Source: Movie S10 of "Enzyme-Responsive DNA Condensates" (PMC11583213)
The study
The authors build cell-free, membrane-less droplets (condensates) from four-armed DNA nanostars carrying single-stranded DNA anchor strands. Fluorescent nucleic-acid substrates can bind the anchors, and the authors test what nucleic-acid-cleaving enzymes do to them.

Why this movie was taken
Condensates had been mixed with three RNA strands (200 nM each) that compete for the same anchor; longer strands bind more strongly and diffuse more slowly. RNase H, which digests RNA only when paired with DNA, was used at 25 U/mL, the intermediate of three doses tested. Epifluorescence and bright-field imaging, 30 °C. Panels, left to right: bright-field; 40 nt RNA (Atto 488, magenta); 25 nt RNA (Atto 647, yellow); 14 nt RNA (Atto 550, blue); and what appears to be an overlay (not labelled). The colours are display colours. Printed clock 0 to 200 min; 101 frames, so about 2 min apart if evenly spaced. Scale bar 10 µm.

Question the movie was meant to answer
Does the amount and distribution of each RNA strand in the condensate change over time with RNase H present, and if so how and when?

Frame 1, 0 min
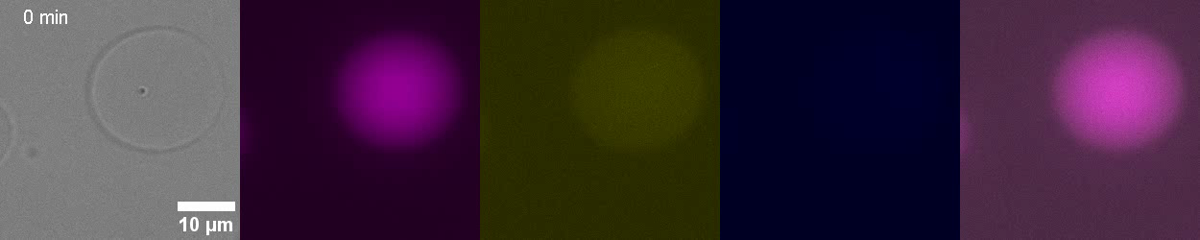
The system is a liquid-like droplet, without membrane or cells, in which four-armed DNA nanostars hold one another through weak, reversible base-pairing. Single-stranded anchors on the nanostars recruit RNA from solution. Three RNAs compete for the same anchor, and because the 40 nt strand pairs most stably, it should hold most sites and keep the 25 and 14 nt strands out. RNase H cuts RNA only within an RNA–DNA duplex, so binding the anchor is what makes an RNA vulnerable. Cutting should spare the DNA anchor and free it for another strand; the experiment asks whether digestion hands the anchors from one RNA to the next.

At 0 min the 40 nt RNA dominates, strongly concentrated in a smooth, nearly round condensate about 23 µm wide. The 25 nt RNA is only slightly enriched, and the 14 nt RNA is barely detectable inside. This fits the affinity order, although brightness cannot be compared between dyes, and the signal around the condensate cannot be read as free RNA because the display's black level is unknown. The 40 nt signal fades toward the edge more steeply than a fully loaded sphere should: it drops to half at about 70% of the radius, against about 90% in a companion movie where this strand fills a condensate of similar size. RNase H has therefore probably started to strip the periphery already, though a focus difference could contribute.

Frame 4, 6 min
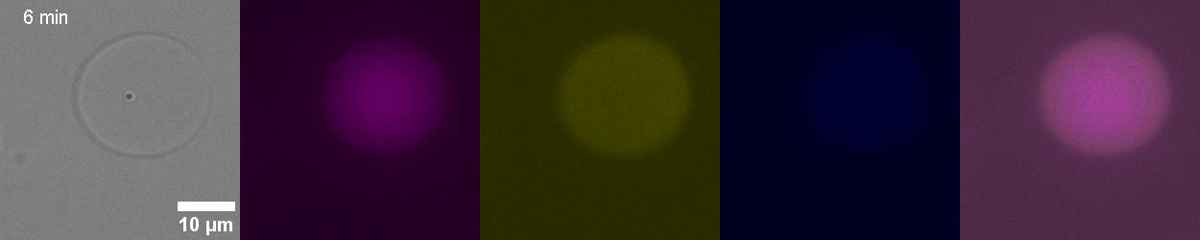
RNase H appears to be clearing the 40 nt RNA from the anchors, and the shorter strands are beginning to take the freed sites. From the first 2 min, with no visible lag, the 40 nt signal falls at every step, losing roughly half its excess over the surroundings by 6 min. Over the same time the 25 nt RNA becomes clearly enriched and the 14 nt RNA rises faintly. Bleaching could contribute to the 40 nt loss but would not make the other two rise, and simple exchange should favour the stronger binder. Probably, cut fragments pair too weakly to stay and diffuse out with their dye.

The condensate keeps its size and outline, as expected if the DNA scaffold is spared. The 25 nt RNA gains mostly at the periphery, where its excess rises by about 60% against little more than 10% at the centre, so it is entering from the surface and being captured there. The 40 nt RNA fades by nearly the same fraction at centre and periphery. Its digestion is therefore not visibly confined to the rim, and the enzyme probably already reaches well into the droplet.

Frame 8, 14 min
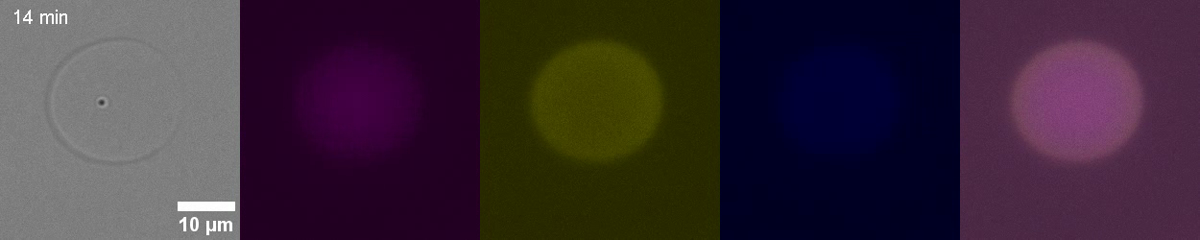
RNase H is still clearing the 40 nt RNA, while the 25 nt RNA increasingly takes its place on the anchors. The 40 nt excess falls by a little under half over these 8 min, a slower loss than before. That is expected as fewer 40 nt hybrids remain to cut, and newly bound 25 nt RNA, itself a substrate, probably now competes for enzyme. The 25 nt signal climbs gradually, so binding from solution still outpaces its loss. The 14 nt RNA also rises, but faintly, fitting its weaker hold on the anchor.

The 25 nt RNA now forms a faint rim, about a fifth brighter than the centre. A uniformly filled sphere would look brightest at its centre, so this strand is accumulating near the surface, as expected if it is captured by the first free anchors it meets. The remaining 40 nt RNA stays centre-weighted but its profile is flattening, so the core is losing that strand too. The droplet's unchanged size and smooth outline indicate that its DNA network remains intact.

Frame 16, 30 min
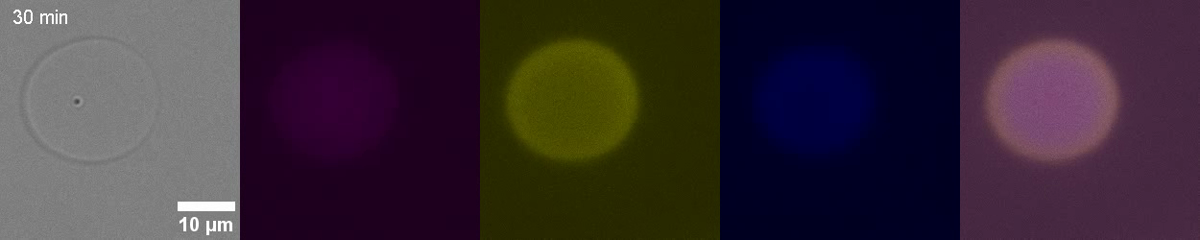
RNase H continues to free anchors from the 40 nt RNA, and the two replacement strands are now settling at different depths. The 40 nt excess falls by only about 30% over these 16 min and is levelling off, with what remains still brightest in the core. The 25 nt RNA climbs steadily and its rim grows to about 30% brighter than the centre, so the core is poorer in this strand. This strengthens the case for replacement from the surface inward; a fixed focus difference between dyes would not make the rim grow.

The 14 nt RNA now rises clearly, filling a narrower disc inside the 25 nt rim. Probably, the 25 nt strand is captured by the first free anchors it meets and outcompetes the 14 nt strand there, while the smaller, weaker binder diffuses past to sites opening deeper. The condensate's unchanged size shows no sign of scaffold loss.

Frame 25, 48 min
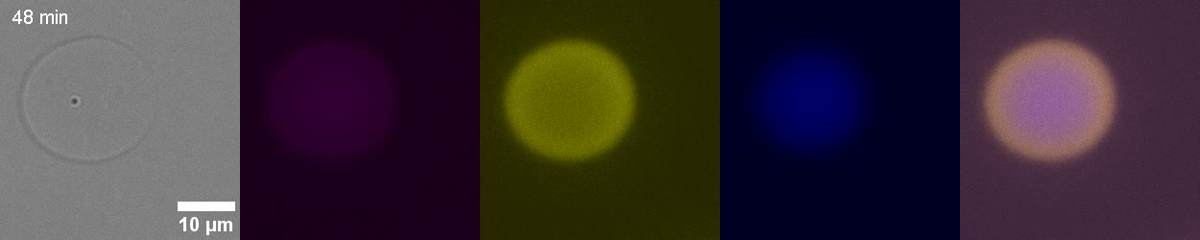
The condensate is sorting its two replacement RNAs into a shell and a core. The 25 nt RNA keeps accumulating and its bright rim becomes broader, which probably marks a front of tightly held strand filling anchors inward from the surface. Its centre also brightens, but that view includes the shell above and below. The 14 nt RNA more than doubles at the centre while rising only slightly at the periphery, so its disc narrows because new strand settles in the core. Probably, the stronger 25 nt binder denies it the outer anchors, and its weak, quickly reversed pairing lets it move to free anchors deeper in. Faster digestion of 14 nt hybrids near the surface could add to this. A companion movie in which the 40 nt strand steadily accumulates, with no sign of digestion, shows the same 25 nt shell around a 14 nt core, so competition alone can produce this sorting.

The 40 nt RNA is now a faint, nearly even residue and changes little, so most of its clearance is over. Since the 14 nt strand gains more visibly than the 40 nt strand loses, it may be filling anchors emptied earlier, though the dyes cannot be compared quantitatively. Both RNAs still accumulate faster than they are lost, in a condensate of unchanged size.

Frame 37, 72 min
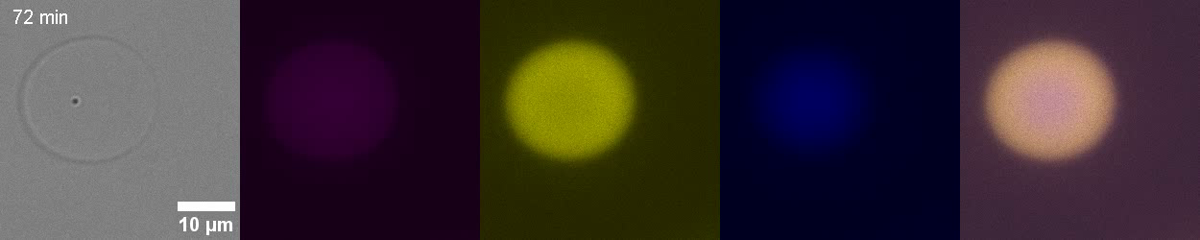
The 25 nt RNA is completing its inward advance and now appears to be evicting the 14 nt RNA from its last refuge in the core. The 25 nt strand brightens steadily, most of all at the centre, until its rim merges into a nearly even disc. A uniformly filled sphere should look brightest centrally, so the core probably still holds somewhat less of it.

The 14 nt RNA concentrates a little further in the core until it peaks at about 54–56 min, then loses nearly a fifth by 72 min. Its gain was therefore temporary: it probably held deep anchors only until the stronger binder reached them. After the peak its disc keeps its width and dims in proportion at centre and edge, so the shape alone cannot separate displacement from digestion by RNase H or bleaching. Displacement is favoured because the 25 nt RNA rises most in the core at the same time, and because the 14 nt core vanishes in the same way when the 25 nt strand fills the condensate in a companion movie that shows no sign of digestion.

The faint 40 nt residue no longer falls, so anchors for the 25 nt RNA now probably come largely from the 14 nt strand. Delivery of 25 nt RNA still outpaces its digestion, and the DNA scaffold keeps its size.

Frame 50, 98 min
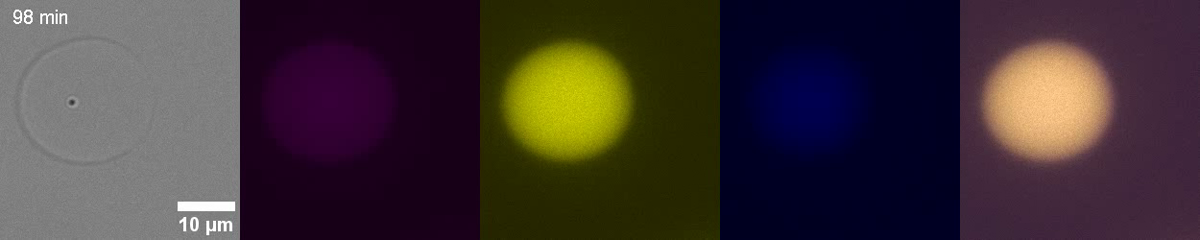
The 25 nt RNA has filled the condensate through to its core, bringing the surface-to-centre handover of anchors close to completion. Its signal rises at every step, most at the centre, and the nearly even disc becomes a dome that fades toward the edge. That approaches the profile of a uniformly filled sphere, so the core deficit inferred earlier has largely closed, although the centre is still gaining fastest.

The 14 nt RNA dims steadily over the same period, losing about a quarter of its central excess, and the core where it stood out in the overlay shrinks and disappears by about 94 min. Loss matched in time to the 25 nt gain supports displacement by the stronger binder, with RNase H perhaps helping by cutting 14 nt hybrids. A broad, centre-weighted 14 nt signal remains, so the overlay core disappears partly because the 25 nt signal outshines it.

The 40 nt residue falls no further and even brightens slightly, so it may not be intact, digestible hybrid; leakage from another dye is possible. The 25 nt RNA still arrives faster than it is lost, and the condensate's steady size shows no scaffold damage.

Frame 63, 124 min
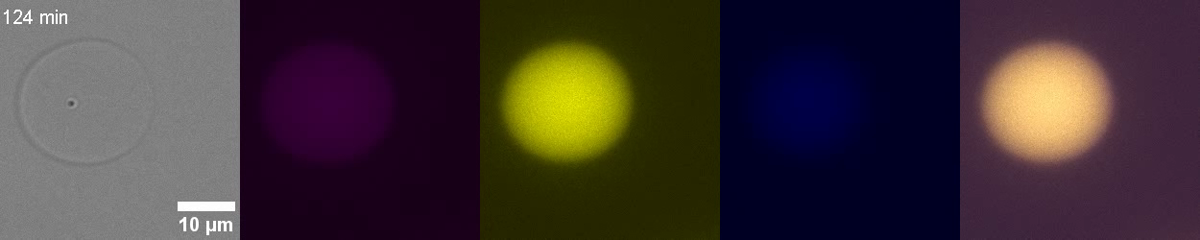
The condensate is approaching a plateau in which the 25 nt RNA holds most of the occupied anchors. Its signal still rises, but modestly over these 26 min, and again most at the centre, so the dome becomes slightly steeper and the core was still filling at 98 min. The 14 nt RNA fades a little further to a faint, broad residue, as expected if the stronger binder is taking the last sites it held.

RNase H removed half the 40 nt excess within 6 min, yet the 25 nt strand on the same anchors shows no net loss. The 25 nt hybrid is not resistant: in a companion movie at twice this enzyme dose, with the 25 nt strand alone, its signal is gone within about 3 min. Probably, either 25 nt RNA from solution replaces what is cut, or an ageing enzyme now cuts slowly. The 40 nt residue and the condensate's size are unchanged, so the DNA scaffold still appears intact.

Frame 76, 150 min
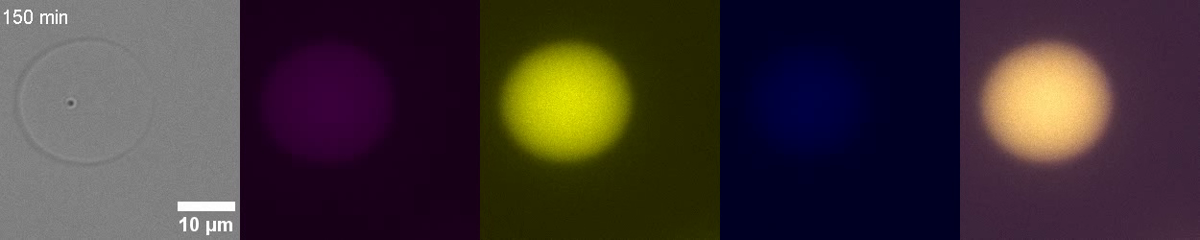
The condensate has nearly reached its plateau, with the 25 nt RNA holding most of the occupied anchors. Its signal gains only about 2% over these 26 min. The overlay shows a slight further shift toward this strand in the centre, where the 14 nt RNA loses roughly another eighth of its excess, so the last exchange in the core is probably slow displacement by the stronger binder.

A steady signal does not mean that RNase H has stopped. Binding of fresh 25 nt RNA may now balance cutting, or the enzyme may have lost activity and left a stable hybrid; these frames cannot separate the two. The signal around the condensate is also steady but does not help, because free RNA, cut fragments that keep their dye and plain background would look the same.

The 40 nt residue and the condensate's size are unchanged, so there is still no sign of scaffold loss.

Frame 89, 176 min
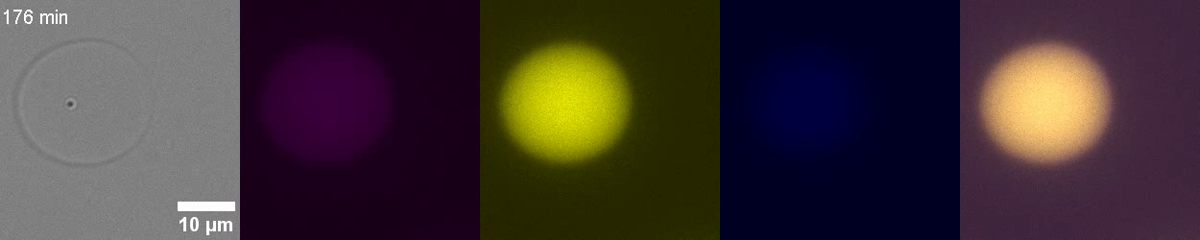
The condensate stays at its plateau: the 25 nt RNA keeps the same centre-bright profile within 1%, the 40 nt residue stays faint and steady, and the outline holds, so the DNA scaffold still appears intact. Only the 14 nt RNA still changes, losing about a tenth of its small remaining excess. That slow decline is probably the last displacement or digestion of this strand, or bleaching.

The length of this standstill is informative. RNase H cleared most of the 40 nt RNA in under 50 min, and the 25 nt RNA was supplied at the same concentration. If cutting had continued at that pace, the 25 nt supply would probably have run down by now, yet its signal does not fall. I therefore now favour much slower cutting over a brisk balance of cutting and rebinding, most likely because the enzyme has lost activity, since a higher dose of fresh enzyme clears the 25 nt strand within minutes in a companion movie. Dye-bearing fragments that stay paired after cutting could also hold the signal steady.

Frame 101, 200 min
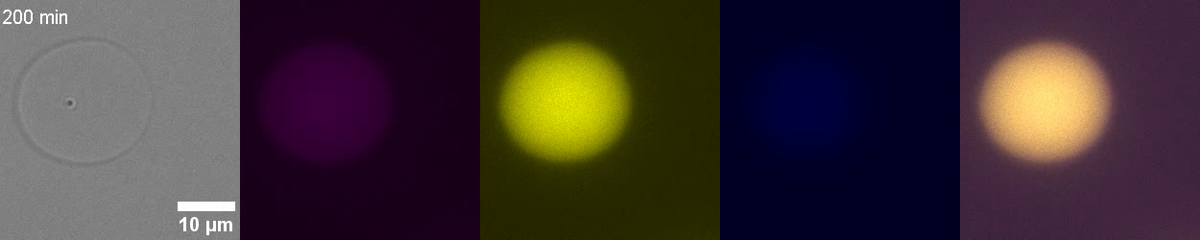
The condensate ends the movie at the same plateau, with the 25 nt RNA holding most of the occupied anchors. The 25 nt and 40 nt signals do not change beyond flicker over these 24 min, the slow 14 nt decline has almost levelled off, and the droplet keeps its size, so RNase H shows no sign of harming the DNA scaffold.

At this enzyme dose the handover therefore stalls after its first full step. The 40 nt RNA was cleared, mostly within 50 min, and the 25 nt RNA replaced it from the surface inward. The 14 nt RNA held the core only briefly, peaking near 56 min, and never took over. Probably, too little enzyme activity remained to clear the 25 nt hybrid; a higher dose might push the sequence further.

The steady 25 nt signal is the main evidence for weak cutting, though fragments that stay paired could mimic it. The absence of a 14 nt takeover says less, because RNase H may have destroyed much of that strand during its earlier binding.

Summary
DNA nanostars hold together as a liquid-like droplet whose single-stranded anchors recruit competing RNAs. At 0 min the 40 nt RNA, the strongest binder, dominates, though its periphery is probably already being stripped. Its signal excess roughly halves by 6 min, falls by a little under half again by 14 min, and levels off as a faint residue from about 34 min, consistent with RNase H cutting the RNA in RNA–DNA hybrids while sparing the anchors.

The 25 nt RNA enters as this happens, forming a faint rim by 14 min and a clear one by 30 min, a nearly even disc near 72 min and a centre-bright dome by 98 min. The 14 nt RNA rises inside that rim, concentrates in the core, peaks near 56 min, then fades as the 25 nt RNA fills the core. Displacement by the stronger binder probably drives this, perhaps with digestion.

From about 150 to 200 min the 25 nt and 40 nt signals are steady and only the faint 14 nt residue still declines. The droplet keeps its size within about 2% throughout, so its DNA scaffold shows no damage.

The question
Yes: amount and distribution both change. The 40 nt RNA falls from the start, the 25 nt RNA rises to a plateau near 124–150 min while spreading from rim to core, and the 14 nt RNA is prominent only briefly, in the core. Frames at 0, 30, 56, 72 and 150 min show the sequence; 200 min shows it stalled, without takeover by the 14 nt RNA.

The movie answers the description clearly for this one condensate, but the mechanism only partly. It includes no enzyme-free control, dye brightnesses cannot be compared directly, and fluorescence cannot distinguish intact RNA from dye-bearing fragments.

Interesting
1. The 25 nt shell around a temporary 14 nt core suggests that binding strength and mobility sort strands by depth. A companion movie in which the 40 nt strand finally wins, with no sign of digestion, shows the same shell and core, so competition alone can make the pattern. I am confident of the pattern and fairly confident of this cause. Confocal sections, swapped dyes and droplets of different sizes would test it; a diffusion-limited front should take longer to fill larger droplets.

2. The 25 nt RNA persists although the 40 nt RNA cleared quickly. Poor cutting of the shorter hybrid is unlikely: at twice this dose the 25 nt strand alone clears within about 3 min in a companion movie, and in other work E. coli RNase H cuts 10–11 nt hybrids faster than longer ones (PMC11594918). Lost enzyme activity, or fragments that stay paired, could explain it; I favour lost activity, with moderate confidence. Adding fresh RNase H at 200 min and running the recovered RNA on a gel would help separate these.

3. The 25 nt RNA keeps rising long after most 40 nt loss, and takes about 100 min to reach the core here against about 24 min in the companion movie, in a droplet of similar size. Slow diffusion alone is therefore a weak explanation. Undyed 40 nt fragments may still block anchors, or cutting of the 25 nt strand may hold its front back. This is speculative, and the two runs may differ in RNA supply. Labelling the 40 nt RNA at both ends and varying the 25 nt concentration would test it.

